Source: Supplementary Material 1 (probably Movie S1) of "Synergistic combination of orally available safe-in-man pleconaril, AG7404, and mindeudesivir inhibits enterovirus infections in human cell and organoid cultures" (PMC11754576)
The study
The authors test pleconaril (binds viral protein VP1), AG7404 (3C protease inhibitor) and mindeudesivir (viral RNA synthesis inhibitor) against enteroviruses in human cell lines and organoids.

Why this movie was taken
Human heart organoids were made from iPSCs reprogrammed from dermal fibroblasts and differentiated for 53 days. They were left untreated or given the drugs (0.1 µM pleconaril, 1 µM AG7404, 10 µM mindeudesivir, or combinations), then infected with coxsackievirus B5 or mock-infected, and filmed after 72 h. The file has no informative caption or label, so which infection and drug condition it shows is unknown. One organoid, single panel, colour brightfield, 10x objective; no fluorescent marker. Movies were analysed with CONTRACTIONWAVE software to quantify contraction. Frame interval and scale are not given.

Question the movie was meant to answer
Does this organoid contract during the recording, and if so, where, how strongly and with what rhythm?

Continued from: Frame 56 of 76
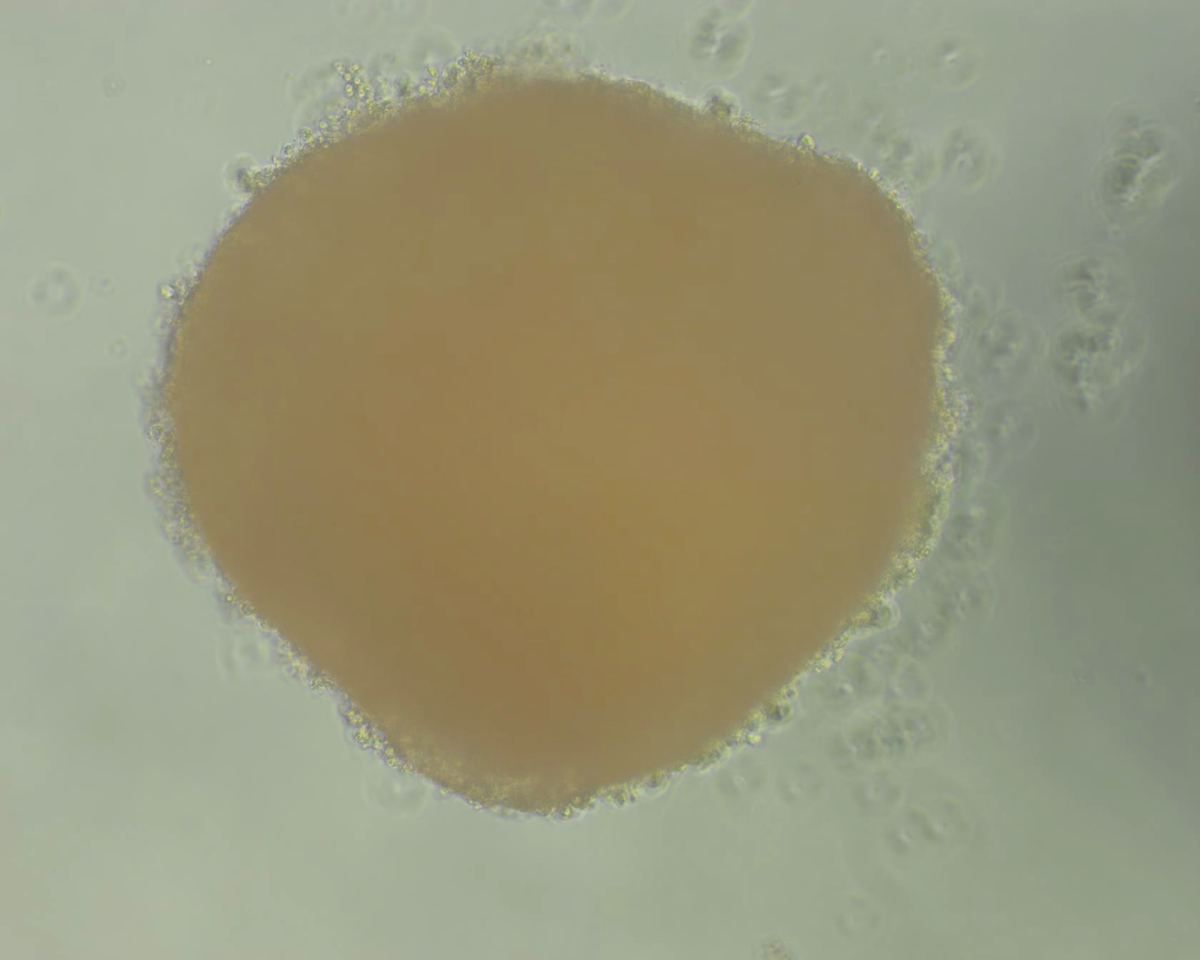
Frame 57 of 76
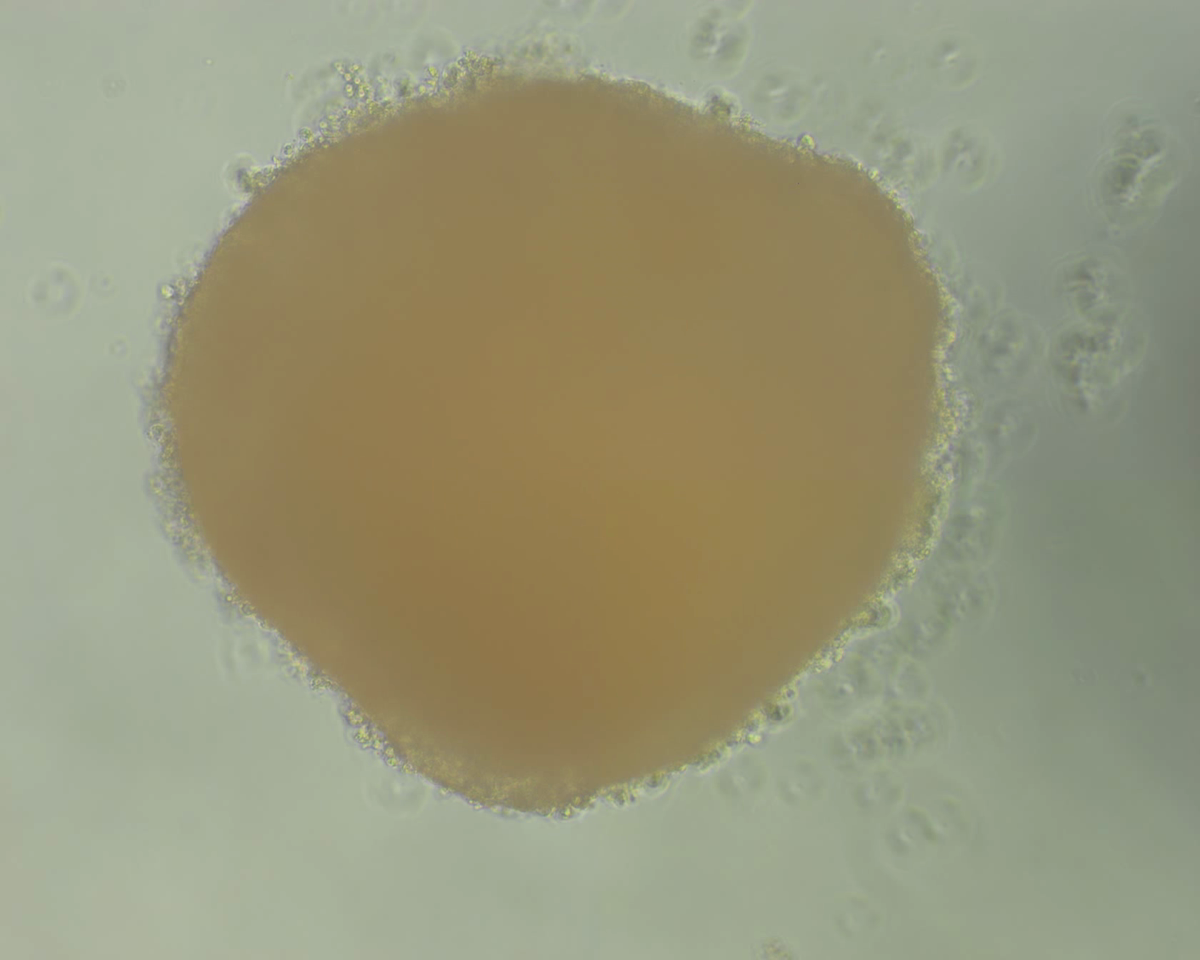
The heart muscle again makes no visible contraction: over this single step the organoid's margin does not draw in, and the rounded cells attached to the lower rim keep their positions and spacing. The smoother shading across the core displaces no tissue edge, so it is the encoding refresh from frame 56 settling rather than muscle changing thickness.

The outer cardiomyocytes therefore show no change in force large enough to reshape the rim, and nothing suggests that a twitch is starting from any one side, as it might if a local pacemaking site were driving the tissue. Slow-beating, electrically quiet and failed muscle all remain possible. This step leaves the balance set out at frame 56 unchanged and says nothing about infection or drug protection.

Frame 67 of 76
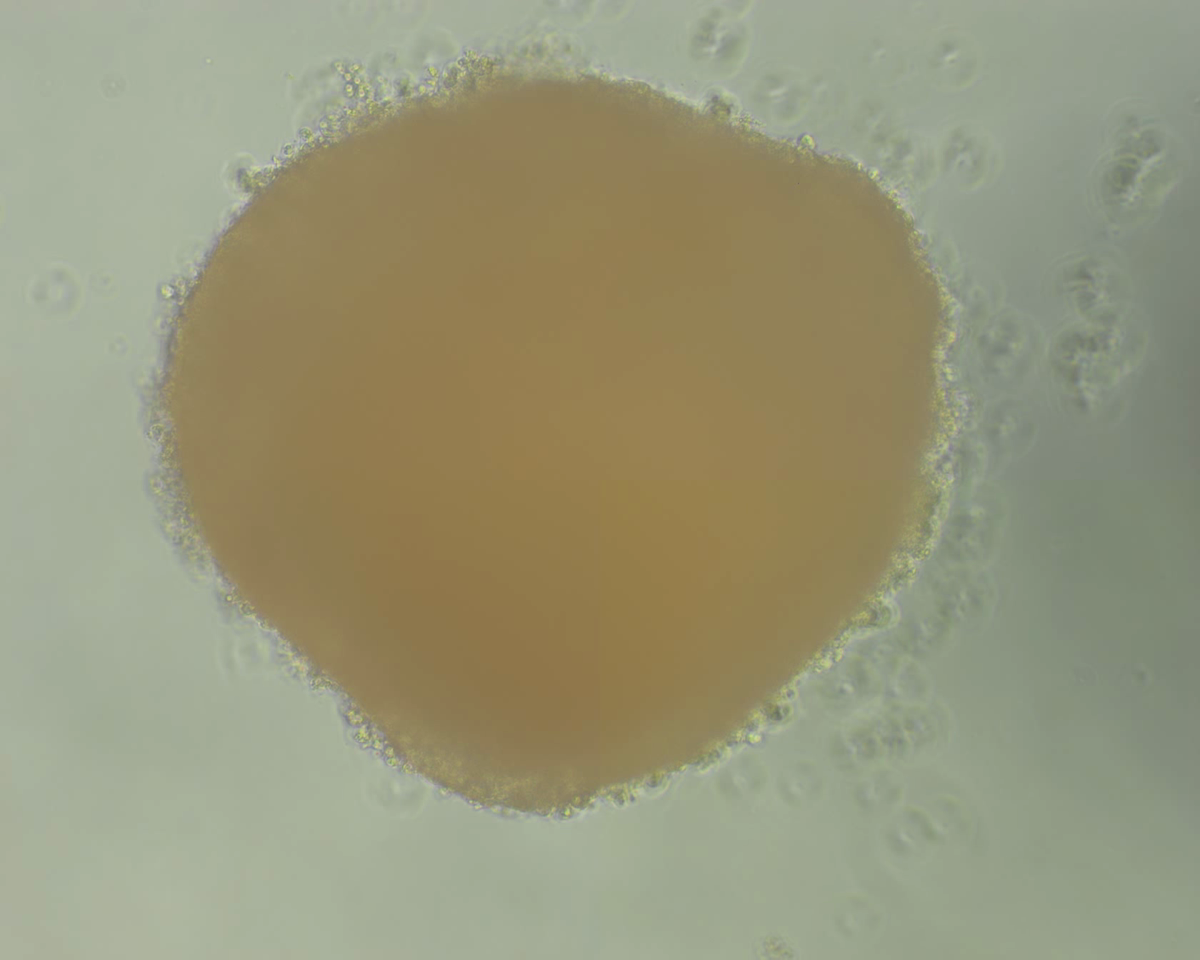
The heart muscle still shows no contraction across these ten frames: the organoid's margin neither shortens nor recoils, and its attached rounded cells keep their places. The core shifts only in straight-edged compression patches, so no contraction wave can be read from it. A small detached particle beyond the rim drifts steadily closer, without any to-and-fro movement that a beating organoid might impose on the medium.

Almost 90% of the recording has now passed without a visible beat, and the rim also shows no slow tightening or loosening. Whatever tension the outer cardiomyocytes hold is therefore steady, as in resting muscle with low calcium or in muscle locked in a fixed state. A still outline cannot say where the chain fails, if it fails at all: at pacemaking, at calcium release or at the sarcomere. Electrical pacing could reveal quiet but excitable muscle. Caffeine, which empties the sarcoplasmic reticulum, could test whether store and sarcomeres still work together, though a failed response could mean an empty store as well as damaged contractile machinery. Neither test is evident here, so the condition stays open.

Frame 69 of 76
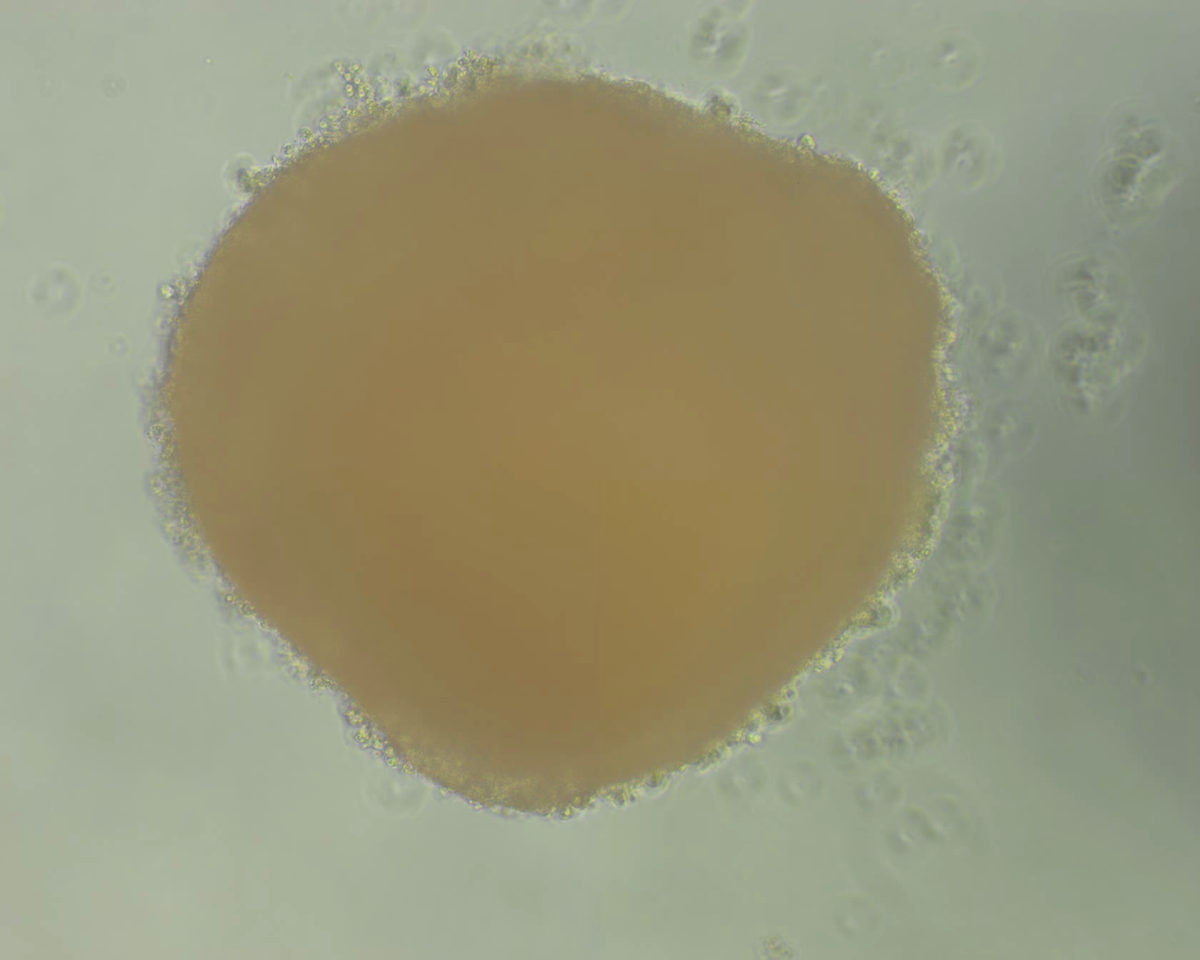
The heart muscle still makes no visible contraction over these two steps: the organoid's margin keeps its outline, and the rounded cells attached to the lower rim hold their spacing. The faint shading in the core moves no tissue edge, so it is compression and not shortening muscle.

The outer cardiomyocytes therefore keep whatever tension they had, with neither the start nor the end of a twitch. This leaves slow-beating, electrically quiet and failed muscle all possible, and it adds nothing about infection or drug protection.

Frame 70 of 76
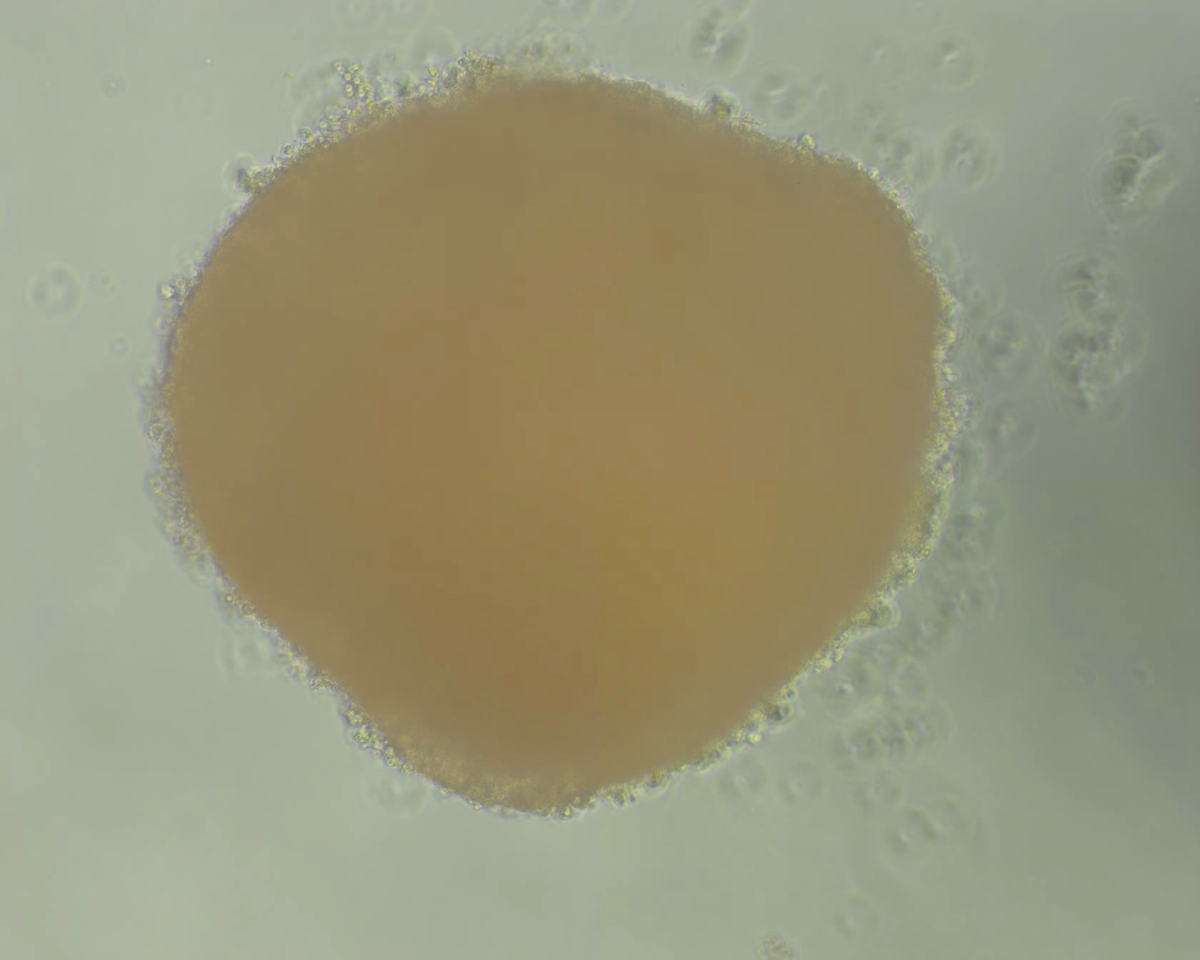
The heart muscle still makes no visible contraction over this single step. The organoid's margin neither draws in nor recoils, and the rounded cells attached to it keep their spacing, including on both flanks of the lower rim. The core's shading is redrawn in small blocks that carry no tissue edge with them, so this is an encoding refresh and not a wave of shortening.

The outer cardiomyocytes therefore hold a steady tension, with no sign that an action potential has just released enough calcium to reshape the tissue. Only a few frames remain, so even if a beat began now, the recording might catch a single twitch but could not establish a rhythm. Slow-beating, electrically quiet and failed muscle all remain possible, and the infection and drug condition stays open.

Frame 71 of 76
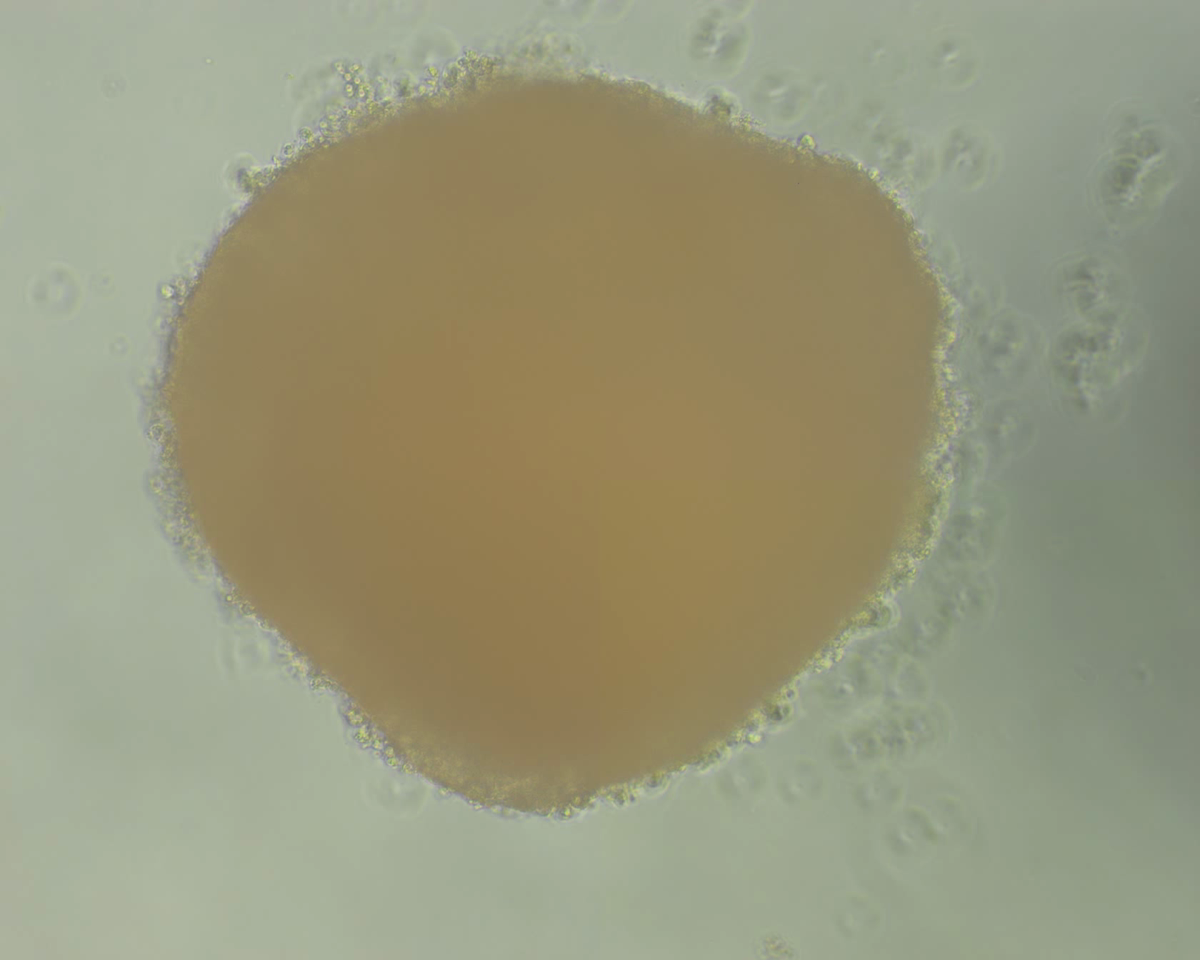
The heart muscle still makes no visible contraction over this single step: the organoid's margin and the rounded cells attached to it keep their positions all the way around, so the outer cardiomyocytes show neither the start of a twitch nor relaxation from one. The core's shading changes along a straight boundary that displaces no tissue edge, which marks it as compression and not a wave of shortening.

That matters for how contraction is scored here, because CONTRACTIONWAVE derives motion from dense optical flow [PMC10799933] and such methods could mistake shading changes for weak beating in the core. A real beat should have a contraction and a relaxation phase, and one strong enough to deform the organoid should also carry the rim cells inward and back. Slow-beating, electrically quiet and failed muscle all remain possible, and the step adds nothing about infection or drug protection.

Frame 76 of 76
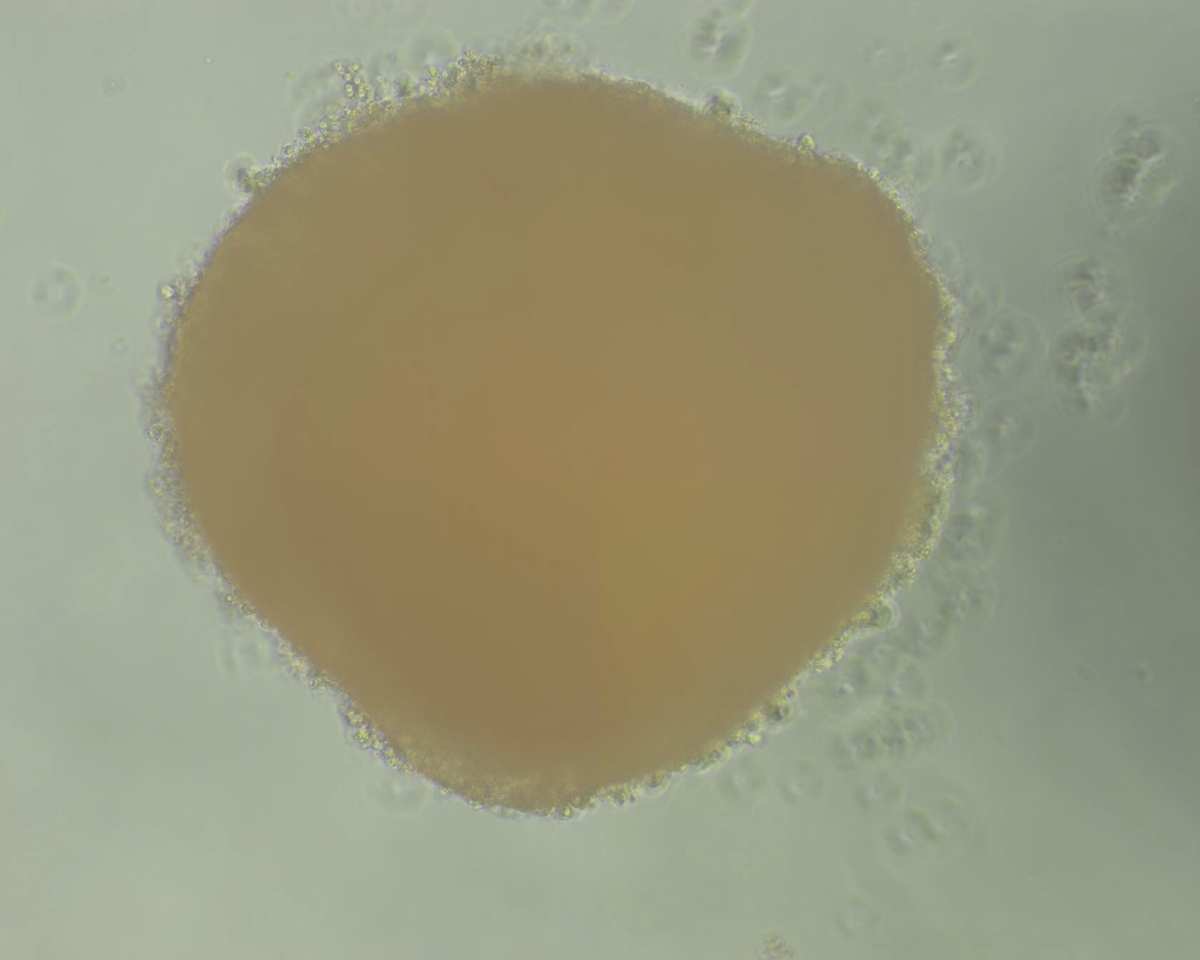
The heart muscle ends the recording without a visible contraction: through these last five steps the organoid's margin neither draws in nor rebounds, and its attached rounded cells keep their places. The straight-edged patches in the core are compression and displace no tissue. The organoid still holds the slightly turned position it took around frame 11, about a quarter of a degree from its start, and its overall size has not measurably changed.

So no beat is visible in any frame, and there is no site, strength or rhythm to report. Companion organoids from the same study beat 10 to 12 times in recordings of the same number of frames, so regular beating of their kind would have shown. Weak shortening deep in the opaque core, or a beat rarer than the recording is long, could still have been missed. The outer cardiomyocytes probably hold steady tension because they are resting, have stopped firing spontaneously, or can no longer turn excitation into force. Coxsackievirus B5 damage could cause the last, but stillness alone shows neither infection nor failed drug protection; that needs identified mock-infected and treated organoids, ideally filmed before infection too.

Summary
This heart organoid is a dense ball of iPSC-derived cardiac tissue. In working muscle, pacemaking cells would fire action potentials that spread through gap junctions, calcium would let myosin pull on actin, and the tissue would shorten and then relax as calcium is removed. None of this activity became visible. In frames 1 to 76 the margin neither drew in nor rebounded, and there was no slow tightening, loosening or new cell loss. The one tissue movement is a small turn of the whole organoid between frames 10 and 12, about 0.2 degrees clockwise, which moved parts of the rim by about 0.3% of the organoid's width, changed its size by no more than about 0.01% and never reversed. Shading changes in the opaque core moved no tissue edge and are compression. The frame interval is not given, but companion organoids beat every 6 to 7.5 frames. If they share this interval and beat at the 0.5 to 1.3 per second measured in other iPSC-derived cardiomyocytes [PMC10098744], this movie probably lasts roughly 8 to 24 seconds, not the 2.5 to 3 seconds of ordinary video rate. The outer muscle may have been resting between rare beats, electrically quiet, or unable to turn excitation into force. Coxsackievirus B5 can injure cardiomyocytes, but this movie does not show whether it was present.

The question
No contraction is visible, so there is no site, strength or rhythm to report. The movie argues strongly against a regular, whole-organoid beat: after frame 12 the organoid's overall size holds steady to within about 0.05%, no rhythm appears in the rim, and steps such as 1–2, 17–20, 37–38, 56–57 and 69–71 show no twitch. Three companion organoids beat regularly 10 to 12 times in the same number of frames and shift rim features by about 0.3 to 1% of their width, so beating like theirs would have been seen. The turn near frame 11 has no inward pull and no relaxation, so it is not scored as a beat, though a single weak twitch cannot be fully excluded. Weak shortening deep in the core, or beats rarer than the recording is long, also cannot be excluded. The movie cannot say whether the stillness reflects infection, drug exposure, maturation or filming conditions, because neither this organoid's condition nor the companions' is labelled.

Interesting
First, rounded, refractile cells coat nearly the whole rim, and loose clumps gather mostly along one flank. The beating companions carry less of such a coat, which could link shedding with silence. They could be cells dying from infection, ordinary shedding in old culture, or shed cells moved there by handling. I am confident of the coat but not its cause. Viability dye and viral VP1 staining, compared with mock-infected organoids, would test it; cleaved caspase-3 alone could miss the loss, because iPSC-derived cardiomyocytes infected with coxsackievirus B3 showed necrosis-like membrane failure [PMC8472939].

Second, the turn between frames 10 and 12 comes with a brief blurring of all in-focus structures, including a detached particle, while the loose clumps hardly move. A knock or focus change that nudged a loosely resting organoid is the likeliest cause. Motion-scoring software could mistake it for one contraction; a repeat recording with a fixed mark in view would tell.

Third, a small particle beyond the lower rim creeps steadily toward the organoid, by about 2% of the organoid's width between frames 1 and 76, without reversing. Its one-way path fits passive drift rather than beat-driven stirring. Simultaneous calcium imaging could show whether the muscle fired unseen meanwhile.

